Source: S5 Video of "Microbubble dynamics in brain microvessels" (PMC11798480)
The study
The authors perfuse juvenile rats (Wistar wild-type, postnatal day 5-15), after death, with a concentrated solution of SonoVue microbubbles and dye, cut live 250-µm-thick cortical brain slices, and film single microbubbles inside microvessels with high-speed microscopy while applying ultrasound pulses like those used to open the blood-brain barrier. There is no blood flow in the slices.

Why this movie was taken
It is one of the longer-timescale recordings, covering a whole pulse. One microbubble in a microvessel is exposed to 1 MHz ultrasound, 10,000 cycles (10 ms), peak-negative pressure 0.2 MPa, travelling from left to right. Single greyscale transmitted-light view, 40x objective, 5,581 frames per second, motion-corrected. The perfused dye (Evans Blue or blue India ink; which one is not stated for this movie) absorbs light, so the vessel lumen should look dark. The printed clock runs from -3.3 to 23.4 ms; zero is presumably the pulse start, though this is not stated. The scale bar length is not stated; from the 0.16 µm pixel pitch it is about 10 µm.

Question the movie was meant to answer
How, if at all, do the microbubble, the vessel and the surrounding tissue respond before, during and after the ultrasound pulse?

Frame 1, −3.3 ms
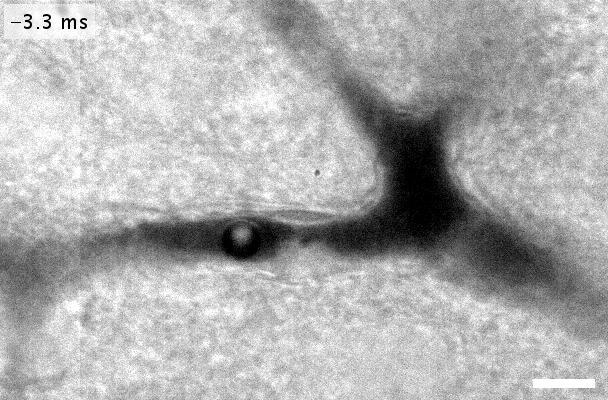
This is a branching microvessel in a slice of juvenile rat cortex. Its lumen is filled with light-absorbing dye, so it stands out dark against the pale neuropil. In living brain, endothelial cells sealed by tight junctions form the blood-brain barrier here, supported by basement membrane, pericytes and astrocyte endfeet; the latter cannot be told apart in this view. The slice has no blood flow, so any later movement must come from ultrasound or from recoil of the vessel and tissue.

Before the presumed pulse start, a single gas-filled, lipid-shelled microbubble about 6 µm wide sits in a side branch, nearly filling it. Its gas refracts light, giving a dark rim and bright centre, and its round outline suggests the wall is not squeezing it. Between bubble and junction the lumen narrows. A slender spindle-shaped body along one wall is probably an endothelial or pericyte nucleus, and a pale bulge indents the lumen opposite. The dye column has sharp edges where in focus, with no obvious leak.

The pulse will travel toward the junction, so radiation force could push the bubble into this narrowing. Each camera frame spans about 180 acoustic cycles, so the movie can reveal net displacement and wall or tissue deformation, but not individual oscillations.

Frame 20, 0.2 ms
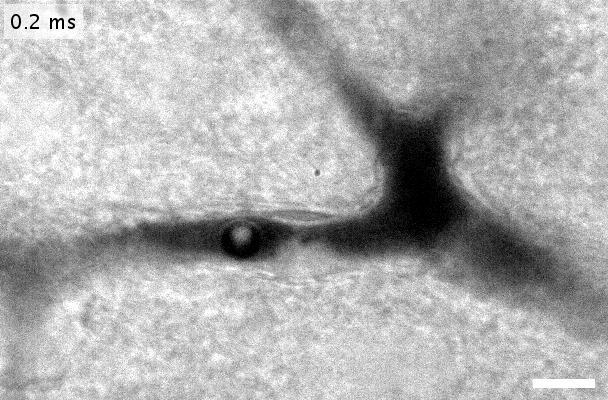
The bubble, vessel and tissue hold still through the 3 ms before the presumed pulse start. The bubble keeps its place, size and round outline, and the dye column, the spindle-shaped body and the pale bulge do not shift beyond frame-to-frame flicker. This is the expected resting state with no flow, and it gives a stable baseline: the bubble is not visibly dissolving or drifting by itself.

If zero marks the pulse start, the current frame falls at most about 200 cycles into the pulse, yet nothing has responded. The bubble's rim is as sharp as at rest, so there is no sign yet of the blur that would come from a bubble swelling and shrinking within one exposure. The bubble has not moved toward the narrowing, and the wall beside it is not displaced. Either the sound has not quite reached this vessel, for example because the clock's zero is slightly early, or its effect is still too small to see.

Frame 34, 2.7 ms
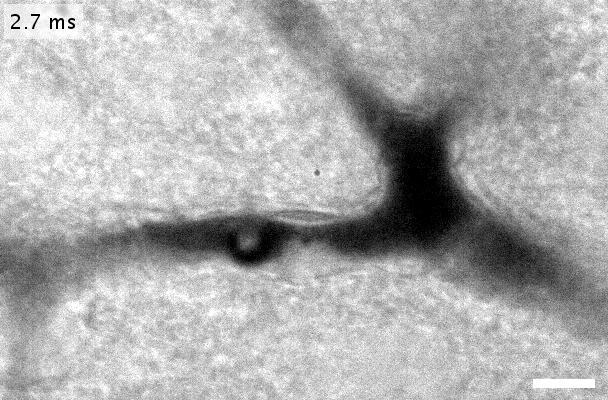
The ultrasound has started to act on the bubble and on the slice. At about 0.4 ms the bubble's outline abruptly blurs, as expected when a bubble oscillates many times within one exposure. The bubble then leads the surrounding tissue by roughly 0.8 µm along the branch toward the junction, the direction of wave travel, which fits acoustic radiation force. Most of this lead is gained by 1.5 ms, after which drag and wall resistance probably balance the force.

The tissue also moves. The neuropil, the junction and every branch shift together by about 0.5 µm along the wave, probably because sound or streaming pushes the whole slice; this motion survives the movie's correction, since a speck fixed in the optics stays still.

Measured against that moving tissue, the bubble's outer rim has pressed about 0.7 µm toward the wall on the pale-bulge side, part of which may be oscillation blur. The opposite wall has begun to lift by about 0.3 µm, so the vessel is starting to widen around the bubble while its flanks stay put. Attraction between an oscillating bubble and a nearby boundary could steer it sideways. No dye visibly escapes.

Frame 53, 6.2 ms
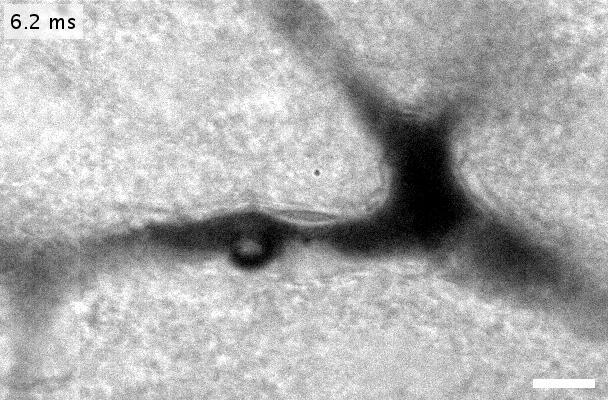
The vessel is now clearly bulging outward on both sides of the bubble. Relative to the tissue, the bubble's outer rim has gone about 0.5 µm deeper into the wall and neuropil on the pale-bulge side, more slowly toward the end. About a quarter to a third of its width now lies beyond the line of the neighbouring wall; the rest is still in the lumen. The bubble no longer gains on the tissue along the branch: the slice as a whole has shifted another 0.5 µm with the wave and is catching up with it.

The opposite wall has risen by about another 0.75 µm, to about 1.1 µm, into a tent filled with dye. It lifts the near end of the spindle-shaped body while the far end stays, so this cell is probably being strained with the wall. The tissue outside the tent moves outward with it.

A bubble simply dragging the vessel sideways should pull that wall inward, so fluid pressure or flow is probably pushing it out. One candidate is microstreaming, a mean flow known to arise when bubbles oscillate near boundaries [PMC13594964]. The gradual slowing fits viscoelastic creep under sustained load. No dye visibly escapes, though subtle leakage cannot be excluded.

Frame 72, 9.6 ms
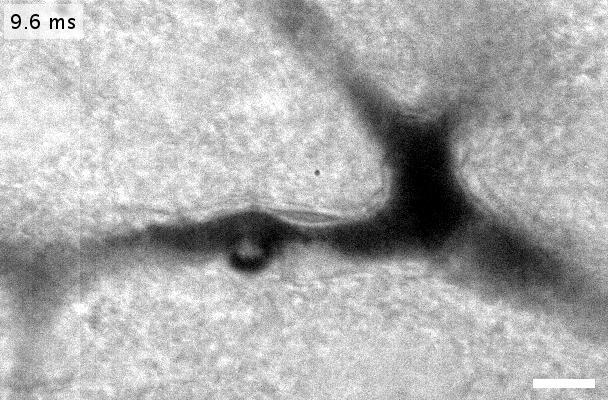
Near the end of the 10 ms pulse, the vessel is still creeping outward, but more slowly, as tissue resistance catches up with the load. Relative to the tissue, the bubble's outer rim has pressed about 0.2 µm deeper into the wall and neuropil, against about 0.5 µm over the previous interval. The tent in the opposite wall has grown by about 0.3 µm, to about 1.3 µm, and the near end of the spindle-shaped body has risen a little further. Slow creep on both sides fits a viscoelastic wall and matrix.

Along the branch the bubble now falls back relative to the tissue and has lost most of its early lead. The slice as a whole has nearly stopped moving with the wave, about 1.2 µm from rest, and has begun a slow common drift across it. One guess is that the wall pocket now holds the bubble against further travel.

The bubble has not burst, and its outline is still blurred, so it is probably still oscillating. Its lumen-facing rim has faded while its tissue-facing rim remains thick and dark; dye moving over it, a tilt out of focus or asymmetric oscillation could each explain this.

No dye plume appears around either bulge. The images cannot show whether the endothelium is merely stretched or locally breached.

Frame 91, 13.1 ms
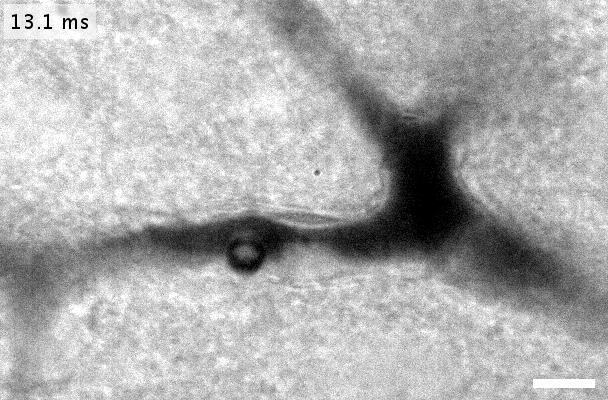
The pulse has ended and the tissue is recoiling, while the bubble stays in place. Between about 10.4 and 10.6 ms the bubble abruptly regains a complete, sharp rim, as expected when oscillation stops. Its outline had been blurred for about 10 ms, the stated pulse length, which supports a pulse start close to zero. The bubble is still about 6 µm wide, so it survived.

The dye-filled tent in the opposite wall, about 1.4 µm high when the sound stops, drops by about 0.5 µm within the first millisecond and then creeps down to about 0.8 µm. The fast part shows elastic recoil once oscillation-driven pressure or flow ends, and the rest is slower. The neuropil beyond the bubble also springs back by more than half of its roughly 0.3 µm outward shift. Recoil therefore occurs on both sides of the vessel.

The bubble itself stays almost as deep in the wall and hardly slips along the branch relative to the tissue; its backward motion of about 0.4 µm is mostly the whole slice relaxing against the former wave direction. In soft hydrogel channels, bubbles pushed into the wall almost always returned within 1–2 ms [PMC7605868]; here slow recovery, adhesion or a wall breach could hold it. No dye plume appears, but a bubble plugging a small breach could hide leakage.

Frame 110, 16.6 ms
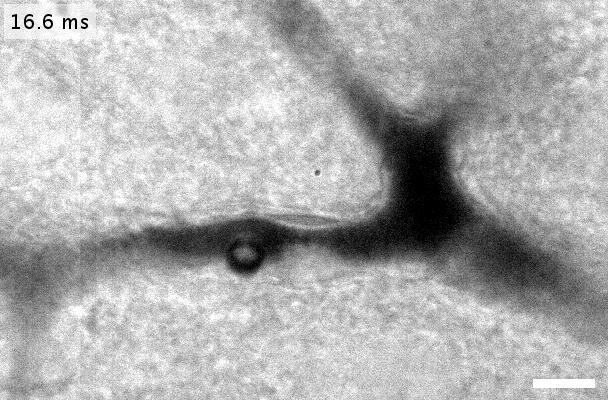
The vessel has passed its fast recoil and is now in a slow tail. The wall opposite the bubble settles toward the lumen by about 0.14 µm relative to the tissue, leaving a tent about 0.7 µm high, and the near end of the spindle-shaped body barely follows. The wall farther along the branch on both sides is back at its resting place, so the remaining bulge is local. A small slow tail after a quick drop is what a viscoelastic wall and matrix would give as fluid redistributes.

The bubble does not return with it. It keeps its size, sharp rim and depth in the wall and neuropil, with no detectable slide along the branch. Millisecond-scale recovery therefore does not push it back. Tissue may recover more slowly, the shell may adhere, or the bubble may sit in a pocket or small breach; these frames cannot distinguish them.

The whole field, junction included, drifts a further 0.2 µm across the branch, which is slice motion and not vessel deformation. The dye column's edges show no spreading plume, although a slow or small leak would be missed over 3.5 ms.

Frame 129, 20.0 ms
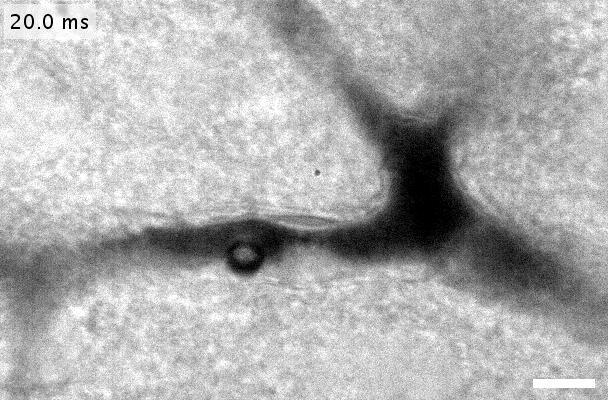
The vessel has nearly settled into a deformed state. Over these 3.4 ms the bubble stays lodged in the wall and neuropil, about as deep as when the sound stopped, with the same size and sharp rim. The tent opposite sinks by only about 0.06 µm, at the limit of detection, so the slow settling continues but is fading, and the spindle-shaped body beside it does not visibly change. The slice still drifts about 0.1 µm as one piece.

Ten milliseconds after the pulse, the quickly recoverable strain has therefore been released, and what remains, including a tent still about 0.6 µm high, is either permanent or relaxes much more slowly. With no flow or pulsatile pressure in the slice, little would carry the bubble back into the lumen. Its stable size indicates no visible gas loss. The neuropil just beyond it is no darker than before the pulse, so there is no rapid leak there, but a stretched wall and a breach plugged by the bubble would still look alike.

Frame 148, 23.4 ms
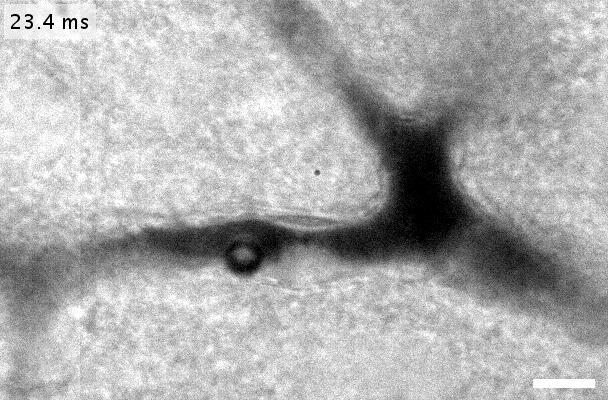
The vessel changes very little over this last 3.4 ms, so it ends the recording still deformed, about 13 ms after the sound stopped. The bubble stays lodged in the wall and neuropil at the same size, with a sharp rim. The tent sinks by perhaps 0.05 µm and remains about 0.5 µm high. The whole slice, junction included, slides back by a further 0.2 µm along the branch without changing the vessel's shape.

Over the whole movie, tissue and bubble recovered differently. The opposite wall regained about a third of its displacement within a millisecond and about 60% by now, and the neuropil beyond the bubble also took back more than half of its smaller outward shift. Tissue on both sides is thus partly elastic, with a slower or lasting remainder. The bubble alone kept nearly all of its sideways displacement, about 1.4 µm relative to the tissue, although it ended with no net advance along the branch.

No dye plume appears, which argues against a large, rapid leak. It does not show that the barrier is intact: without flow or blood pressure little would drive dye out, and opened tight junctions or a plugged breach would be invisible here.

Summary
This dye-filled cortical microvessel behaves as a soft, viscoelastic tube, loaded from inside by an oscillating microbubble, in a slice that itself moves with the sound. At rest (−3.3 to 0.2 ms) nothing moved. At about 0.4 ms the roughly 6 µm bubble's outline blurred, as expected from oscillation. Relative to the tissue it then moved about 0.8 µm along the branch, mostly within 1.5 ms, probably through radiation force, and pressed into one wall. The opposite wall began to lift by 2.7 ms and became a dye-filled tent about 1.1 µm high by 6.2 ms and 1.4 µm at the end of the pulse, perhaps through streaming or pressure from the bubble. Meanwhile the whole slice shifted about 1.2 µm along the wave, and the bubble lost its early lead.

At about 10.4–10.6 ms the rim sharpened, after 10 ms of blur. The tent fell by about 0.5 µm within a millisecond, then crept down to about 0.5 µm by 23.4 ms. The neuropil beyond the bubble also partly recoiled. The bubble stayed about 1.4 µm sideways of its starting place, at unchanged size, and no dye plume appeared.

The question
The movie answers this clearly for visible motion, and only partly for mechanism and barrier damage. Before the pulse, all three components were still (−3.3 ms). During it, the bubble moved forward and sideways and both sides of the vessel bulged outward (2.7, 6.2 and 9.6 ms), on top of a common shift of vessel and tissue. Afterwards, tissue on both sides recoiled partly, first quickly and then slowly, while the bubble stayed displaced sideways (13.1–23.4 ms).

Individual oscillations are too fast to resolve, so radiation force and streaming remain inferences. The endothelium is not resolved either, so a stretched wall and a plugged breach look alike. One bubble and 13 ms of recovery cannot show whether the deformation is permanent.

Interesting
1. The slice moves as a whole. Neuropil, junction and branches shift together along the wave from pulse onset, relax partly afterwards, and drift about 0.9 µm across it, mostly from 6 ms onward. Two other recordings from this study (S4 and S8) show similar pulse-locked shifts. The motion is clear; its cause, perhaps radiation force or streaming acting on the slice, is not. In hydrogel channels without bubbles no pulse-driven motion was identified [PMC7605868]. Test with bubble-free slices and tissue beads.

2. The bubble stays in its pocket after the tissue recoils. In soft hydrogels, bubbles pushed into the wall almost always returned within 1–2 ms [PMC7605868], so slow recovery, adhesion or a breach may act here. In another recording from this study at twice the pressure (S6), a bubble left its vessel and crossed the parenchyma. The retention is clear, its cause is not. Test with seconds-long recording, a membrane label and electron microscopy of the same site.

3. The spindle-shaped body, probably an endothelial or pericyte nucleus, tilts with the tent and mostly flattens afterwards. Cells next to a bubble may feel rapid strain. Confidence is high for the tilt, low for cell identity or signalling. Test with cell-specific labels and calcium imaging.

